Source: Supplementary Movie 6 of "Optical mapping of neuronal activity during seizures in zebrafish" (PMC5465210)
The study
The authors film neuronal activity in the brains of living 4-day-old zebrafish larvae, treated with the convulsant drug pentylenetetrazole (PTZ) to induce seizures, and compare it with tail movement and swimming.

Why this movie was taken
It is part of a check on mounting methods. This larva is fully embedded in an agarose cylinder, tail included; companion movies show larvae with the head held in agarose and the tail free, without or with a paralysing agent. All neurons express the calcium sensor GCaMP6s (shown in grey, brighter when calcium rises). It is a single wide-field view of the head from above, so light from different depths is projected onto one plane. From front to back, the paper divides the brain into telencephalon, optic tectum, cerebellum and medulla. The movie was taken around a convulsion; the PTZ dose is not stated for it. It plays at 10x real speed; the frame interval and scale are not given.

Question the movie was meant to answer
How steady is the position of the brain in the image during a convulsion when the whole larva is embedded, and how does any displacement relate in time to changes in brightness?

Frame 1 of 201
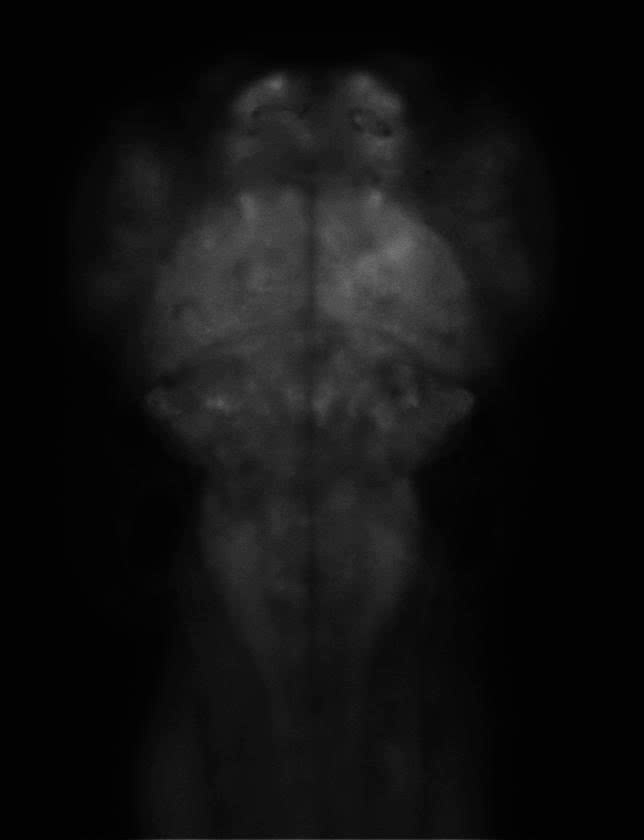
This larval brain balances glutamatergic excitation against GABAergic inhibition, and PTZ tips that balance by blocking GABA-A receptors, so that bursts normally kept local can recruit whole regions. When neurons fire, calcium enters through voltage-gated channels and GCaMP6s brightens; the sensor rises and decays slowly, over hundreds of milliseconds to seconds, so it reports summed bursts, not single spikes. From the front lie the paired telencephalon, the large domes of the optic tectum, the cerebellum, and the medulla tapering toward the spinal cord. Hindbrain and spinal circuits drive the trunk muscles, whose contractions could still pull on the head although agarose holds the tail. The experiment asks whether they do, and whether any shift comes before, with or after the calcium rise.

At this moment the brain appears to be between large discharges: GCaMP6s is dim throughout, and the medulla is no brighter than the tectum. One tectal lobe carries a brighter oblique band than its partner, which may be local activity, though uneven expression or a slight head tilt could also produce it; small bright spots in the cerebellum are equally ambiguous without later frames. The midline and the tectum–cerebellum border are distinct, giving reference points for judging displacement.

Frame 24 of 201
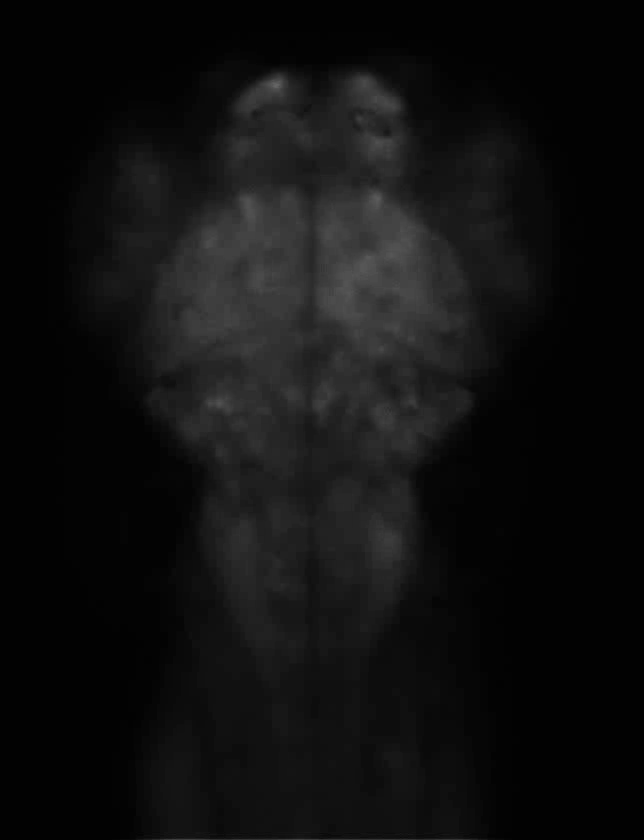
The tectum is winding down from local activity while hindbrain neurons start up, first in one small group and then on both sides, with no brain-wide discharge yet. The oblique band in one tectal lobe fades steadily until it barely stands out, and the rest of the tectum dims slightly. Because the midline and tectum–cerebellum border stay put, the band was probably real activity rather than uneven expression or head tilt, the alternatives left open earlier. Its slow fade fits neurons falling quiet as pumps clear calcium and GCaMP6s releases it; residual inhibition or potassium currents may have ended the burst.

From about frame 19 a lateral patch of medulla on the same side as the band brightens by some 40%. In the last two frames the lateral cerebellum and lateral medulla rise more weakly on both sides at once. A lead group recruiting its bilateral partners would give this order, as would a shared input that reaches one side first; nothing visible links it to the tectal burst. The bright cerebellar pair on the other side persists throughout, suggesting high baseline fluorescence. These calcium changes occur without visible displacement of the brain.

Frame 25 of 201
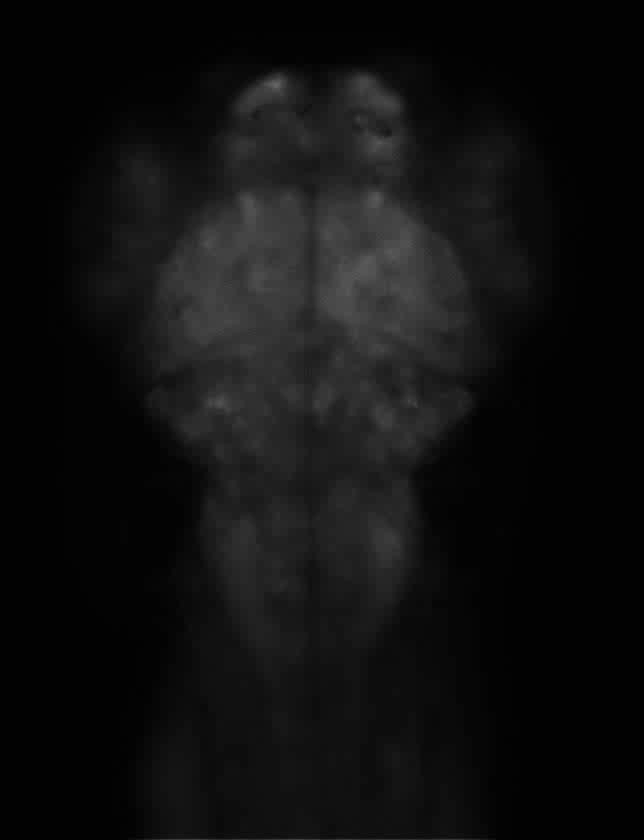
The brain stays in its quiet state between discharges, with no new burst, regional recruitment or displacement in this single-frame step. GCaMP6s in the lateral medullary patch, and the weaker signal in the lateral cerebellum and medulla on both sides, hold about the level they had reached, so the hindbrain activity is neither growing quickly nor clearly ending. One frame is probably too short to tell continued firing from the sensor's slow decay. The slight softening of fine texture across the tectum and cerebellum comes from video compression, not from a calcium change.

The oblique band in the tectal lobe is still faintly visible. Its earlier fading points to activity, but what remains could partly be fixed expression or a slight tilt of the head. The midline and tectum–cerebellum border keep their positions, so there is no sign yet of muscle contraction pulling on the head, and this interval cannot show whether movement leads or follows the calcium rise.

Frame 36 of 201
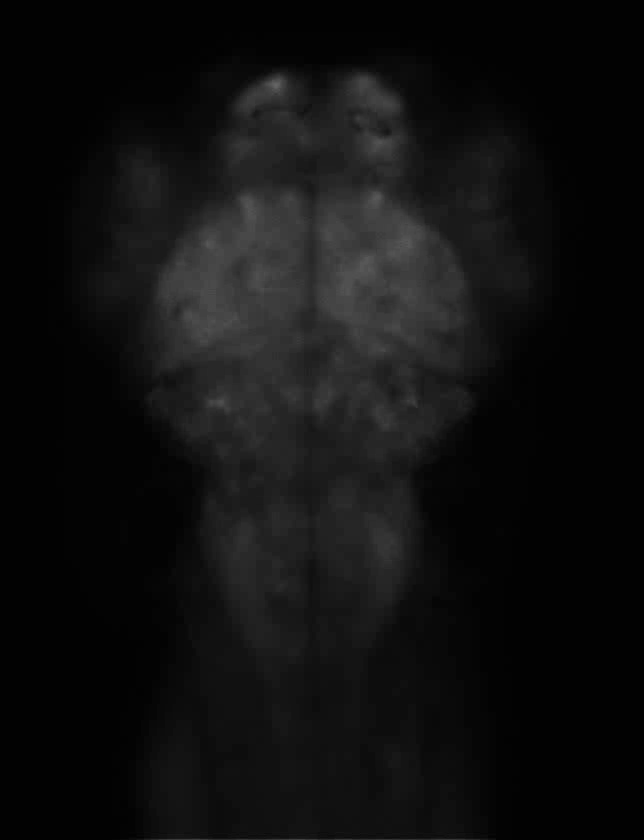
The hindbrain neurons are falling quiet on both sides while the tectum becomes modestly active again, still without a regional discharge. GCaMP6s in the lateral medullary patch dims gradually, and the lateral cerebellum dims by about a tenth on both sides. The hindbrain rise thus looks like a brief bilateral burst whose calcium is now being cleared rather than the start of recruitment.

Meanwhile both tectal lobes brighten a little, mainly the caudolateral part of one and the rostrolateral part of the other, where the oblique band lay. The rise is clearest midway through the interval and then eases slightly. Patches changing in place, in opposite directions in tectum and hindbrain, argue against a uniform illumination change. PTZ-weakened inhibition may let small tectal groups fire together while remaining inhibition keeps them local, though ordinary spontaneous tectal activity could look the same.

The midline and tectum–cerebellum border stay fixed, so these small calcium changes again occur without detectable brain displacement.

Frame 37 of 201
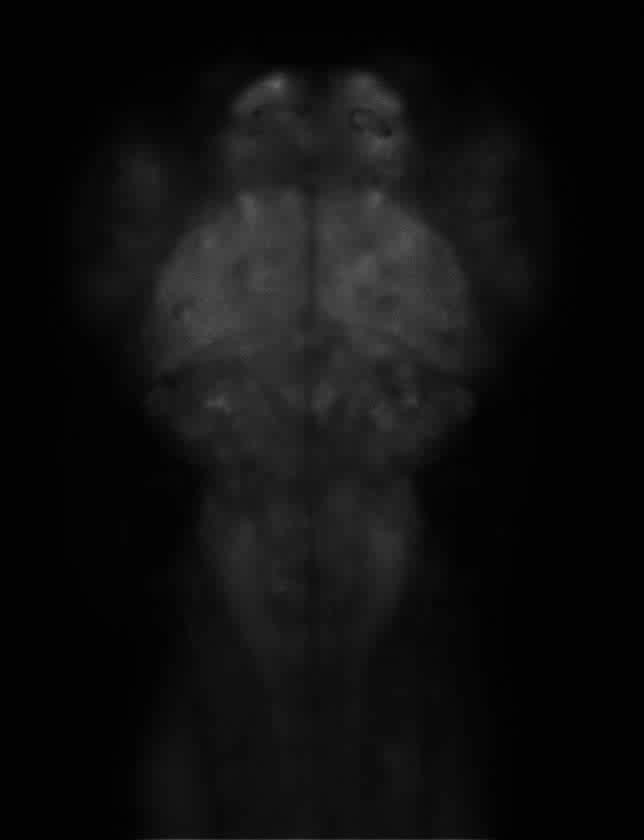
The brain remains in its quiet state between discharges, and the modest tectal activity neither spreads nor clearly ends in this single-frame step. GCaMP6s stays slightly brighter in the same parts of both tectal lobes, while the cerebellum and medulla remain dim. The loss of fine grain across the tectum and cerebellum is video compression, as at frame 25, so it should not be read as neurons falling silent.

Because the sensor decays slowly, the steady tectal signal could mean continued low-level firing or calcium lingering after a burst. The absence of a new rise in neighbouring regions is more informative: the tectal groups have not yet recruited them, probably because enough inhibition survives PTZ to contain them. The midline, tectum–cerebellum border and bright cerebellar pair hold their positions, so no muscle pull on the head is detectable before the convulsion.

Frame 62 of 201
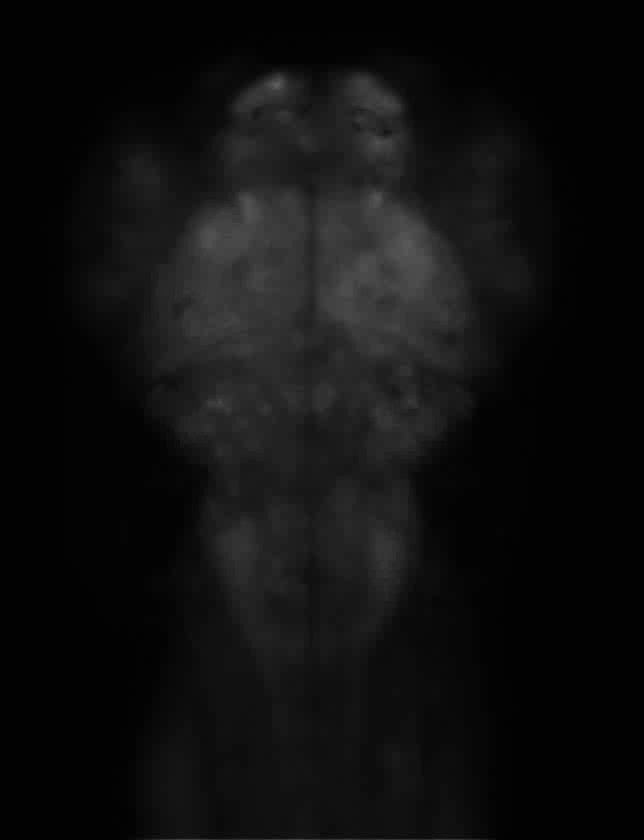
The tectum ends one bout of local activity and starts another in a different place, and the hindbrain on both sides switches on just as the interval closes. GCaMP6s first fades across both lobes, including the caudolateral patch, so the activity left unresolved at frame 37 was ending. Around the middle of the interval, the rostrolateral part of the opposite lobe brightens faster than the earlier signal faded, then holds or eases slightly. A smaller rostrolateral spot in the first lobe rises at about the same time and then weakens.

The diffuse patch probably lies in tectal neuropil, where retinal axons contact tectal dendrites, so PTZ may be amplifying visual input or recurrent excitation there; ordinary spontaneous activity could look similar. In the last frame the lateral cerebellum and, more faintly, the lateral medulla step up on both sides together. Tectal output does reach the hindbrain, but the tectal rise has already flattened by then, so this order does not prove a link.

The midline and tectum–cerebellum border stay in place, so this larger local calcium rise still comes without detectable brain displacement or a brain-wide discharge.

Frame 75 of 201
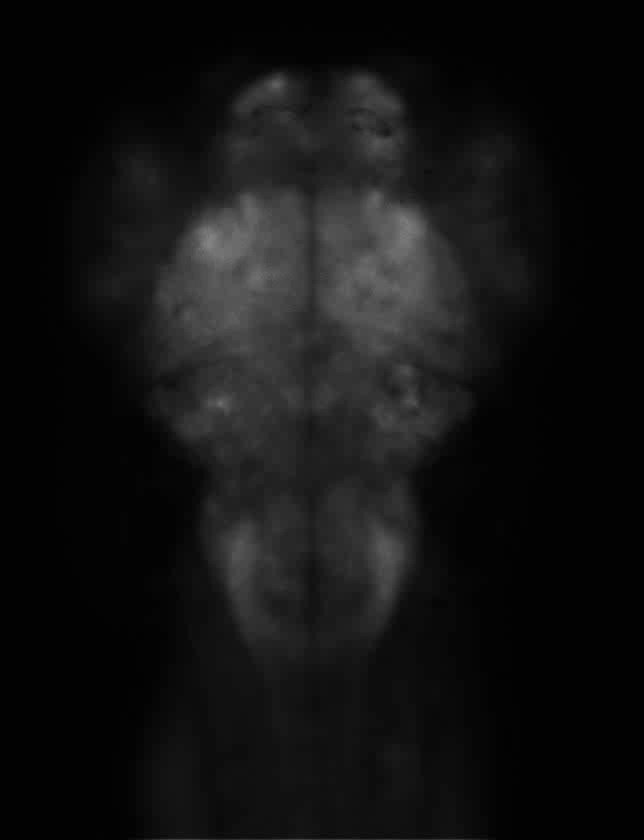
The midbrain and hindbrain are moving from scattered local bursts to activity shared by both sides, with the hindbrain leading; the telencephalon barely changes, so this is not yet a brain-wide discharge. GCaMP6s rises first in the lateral cerebellum and lateral medulla, on both sides together within the first two frames. Only a few frames later does the rostrolateral tectum of one side brighten abruptly. The opposite lobe then follows, as the caudal part of the lateral medulla lights up on both sides. The first tectal focus levels off while the later one is still climbing.

This staggered recruitment fits PTZ-weakened inhibition letting excitation spread between hindbrain and tectum and across commissures. A shared input reaching each region with a different delay could look the same, and the slow sensor blurs the order. The hindbrain lead does mean that the tectum alone did not start this build-up. The bright cerebellar pair also brightens, so its signal is not just the high baseline suggested earlier.

The midline and tectum–cerebellum border still hold, so this broader calcium rise begins before any detectable brain displacement.

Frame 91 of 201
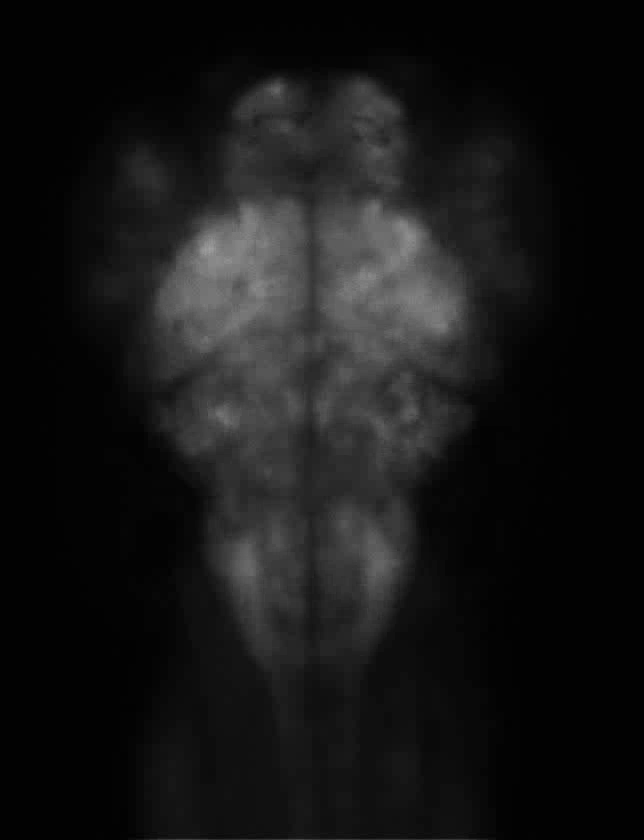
The brain builds toward a general discharge, and the head is then pulled tailward, probably as the convulsion begins. With landmarks still fixed, GCaMP6s first fills in between the rostrolateral tectal foci, which themselves begin to fade, and late in the interval a new caudolateral patch appears in one lobe. The hindbrain takes part: the medial cerebellum gains about a quarter and the medial medulla nearly a fifth, as much as the tectum, while the lateral medulla and telencephalon gain about a tenth. This fits excitation outrunning the inhibition PTZ has weakened.

In the last frame the whole brain shifts caudally, by about 4% of the tectum's width at the cerebellum and medulla and about half that at the telencephalon. The midline barely moves sideways, so trunk muscles on both sides may be contracting and tugging or pitching the head despite the agarose. In that same frame calcium steepens in the tectum and rostral hindbrain, though a change of focal plane may add to the jump.

The gradual rise therefore precedes visible displacement and cannot be caused by it, whereas the steep phase and the first pull arrive within one frame and cannot be ordered. Nor does the lead show that tectum or hindbrain triggers the movement, since the spinal motor circuits are not resolved here.

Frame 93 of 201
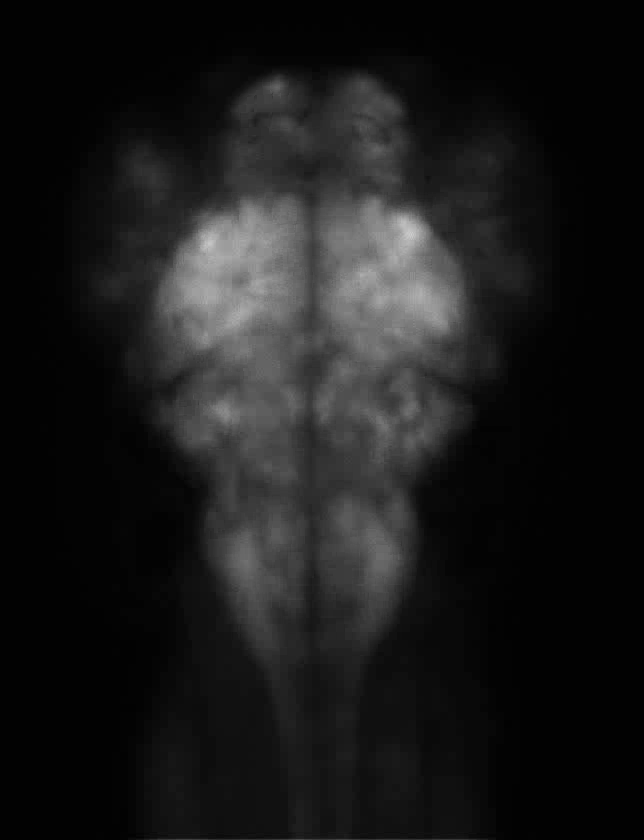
The tectum and hindbrain are now discharging together, and their calcium keeps climbing while the head already begins to slip back from the tailward pull. With the shift allowed for, GCaMP6s rises by about a quarter across both tectal lobes and the cerebellum in only two frames, by about a fifth in the rostral medulla and the rostral cord region, and by about 15% in the lateral medulla. The telencephalon gains less than a tenth. PTZ-weakened inhibition has evidently failed across midbrain and hindbrain at once; recurrent excitation within each region, long connections between them or a common drive could all synchronise them, and the slow sensor would keep rising briefly after a strong burst.

The brain recovers about a third of its caudal shift in these two steps, the cerebellum and medulla moving more than the telencephalon. Trunk muscles are probably easing, or the agarose is pushing back. Brightness climbs while the displacement shrinks, so the shift itself does not set the size of the rise. Tilt through focus could still sharpen or blur the medulla and cord, so their share of the rise is less certain than that of the tectum and cerebellum.

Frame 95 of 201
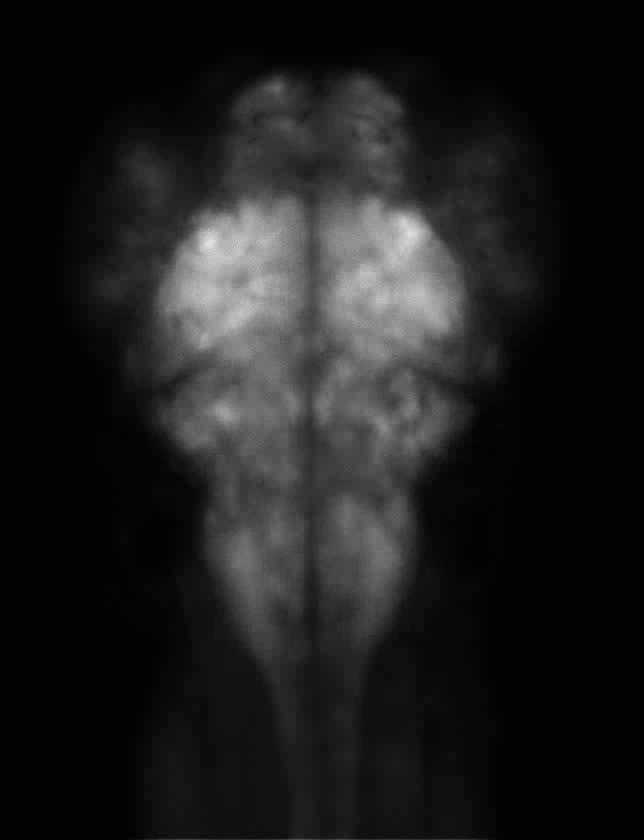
The discharge grows almost in step across midbrain and hindbrain rather than staying at its tectal starting foci. Over these two frames GCaMP6s climbs by about 15% across both tectal lobes, most visibly in their central and caudal parts, and the cerebellum gains slightly more. The rostral medulla keeps pace with the tectum, while the lateral medulla and rostral cord gain 10–13%. Such even growth fits one synchronised network in which most groups are already recruited and firing hard. The sensor's slow rise after the earlier burst could account for part of it, and light from deep neurons may blur how far activity has really spread.

The telencephalon brightens about half as much. Part of that may be light scattered from the tectum, so its own part in the discharge remains unsettled.

The brain stays displaced tailward but holds almost still there, which suggests that the trunk muscles keep up a steady pull or that the head has not yet been released. The rise therefore continues without further movement, and the brightness change is outlasting the main shift.

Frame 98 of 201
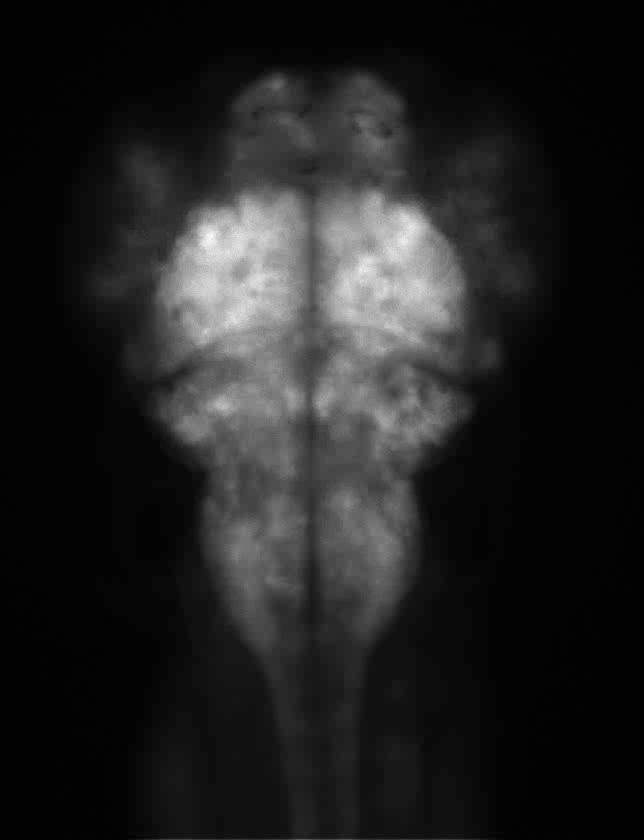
The discharge keeps building across tectum and hindbrain while the head is released from its tailward pull. GCaMP6s rises by about 14% across both tectal lobes, mostly in their central and caudal parts, so they now look almost uniformly recruited. The cerebellum gains more, about a fifth near the midline, and the medulla keeps pace with the tectum. The rostral cord gains less and is levelling off. Continued recurrent firing under weakened inhibition would do this, helped by the sensor's slow rise.

The brain slides rostrally in two steps, the first the larger, and ends close to where it lay before the pull. The cerebellum and medulla move more than the telencephalon, reversing the earlier graded pull, so trunk muscles are probably relaxing and letting the agarose recoil, though a new contraction could also pitch the head. Calcium still climbs once the landmarks have settled, so activity and displacement do not follow the same time course.

The caudal tectal border becomes distinct again, which points to refocusing, so part of the hindbrain gain could be optical. The telencephalon gains only half as much as the tectum: the discharge strongly involves midbrain and hindbrain, with the forebrain's share still uncertain.

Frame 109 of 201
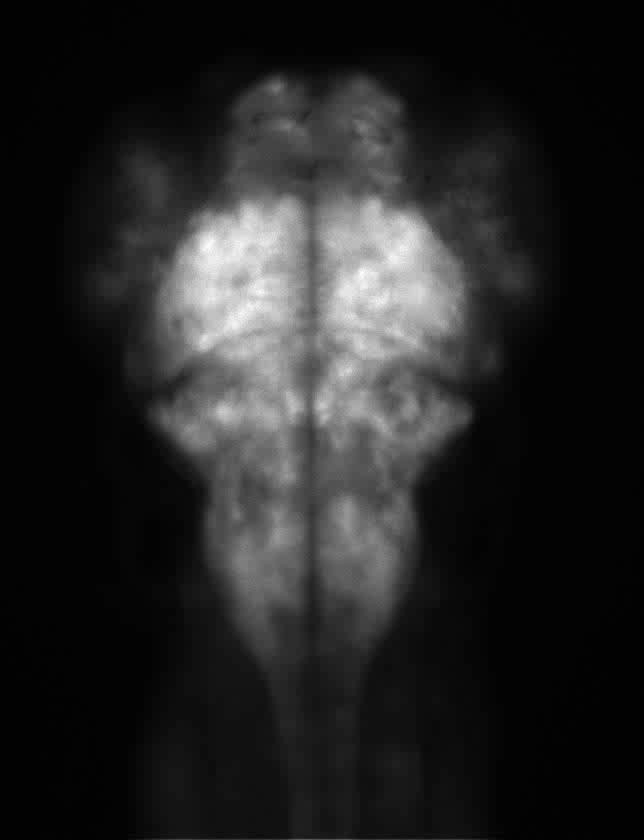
The discharge changes its balance before a second tailward pull arrives: the tectum reaches a plateau, the medial cerebellum goes on rising, and the caudal hindbrain starts to fade. With landmarks steady for most of the interval, GCaMP6s in the tectal lobes rises a little, flattens and slips slightly. The medial cerebellum gains about a fifth and the rostral medulla about a tenth, and because this comes without movement it is probably neuronal. The tectal plateau may mean that firing is sustained, or that calcium entry and clearance nearly balance; the slow sensor cannot separate these.

The rostral cord and caudal lateral medulla begin to dim after about frame 103, several frames before the pull, so this fading is more likely slackening activity there than tilt or defocus. The same larva thus holds declining and growing regions at once.

A slight nudge and then, in the last frame, an abrupt shift carry the brain caudally by about 3% of the tectum's width at the cerebellum and medulla, less at the telencephalon, with the midline still nearly fixed. Renewed trunk contraction on both sides fits. The tectum was already strongly active before this pull, so one sustained discharge accompanies at least two separate displacements.

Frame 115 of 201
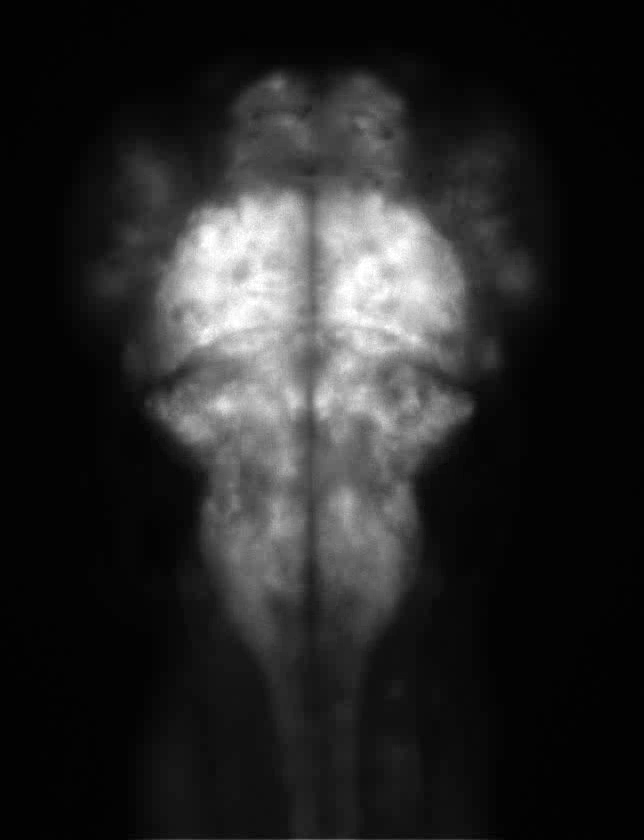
The discharge surges a second time as the head springs back from the second pull. Most of the recovery comes in the first step: the cerebellum and medulla slide rostrally more than twice as far as the telencephalon, which fits trunk muscles relaxing and the agarose recoiling, so the pull was brief. A weaker tailward pull, about three quarters as large, then builds over two frames and reverses in one, leaving the brain close to its recovered position.

GCaMP6s, which had been slipping in the tectum and rostral cord, rises again by nearly a tenth in the tectum, rostral medulla and cord and somewhat more in the cerebellum. Part of the first gain is probably refocusing, but brightness keeps climbing after the recoil while the landmarks hold, and the surge appears in several regions together. Renewed synchronous firing is therefore the likelier cause, and the earlier tectal plateau was a lull rather than the peak. The lateral medulla does not share this late gain.

A convulsive burst that drives both the trunk muscles and a fresh calcium load would explain why pulls and surge coincide, although sensory feedback from the contraction could also re-excite the brain. Displacement comes and goes within a frame or two, while the calcium signal persists.

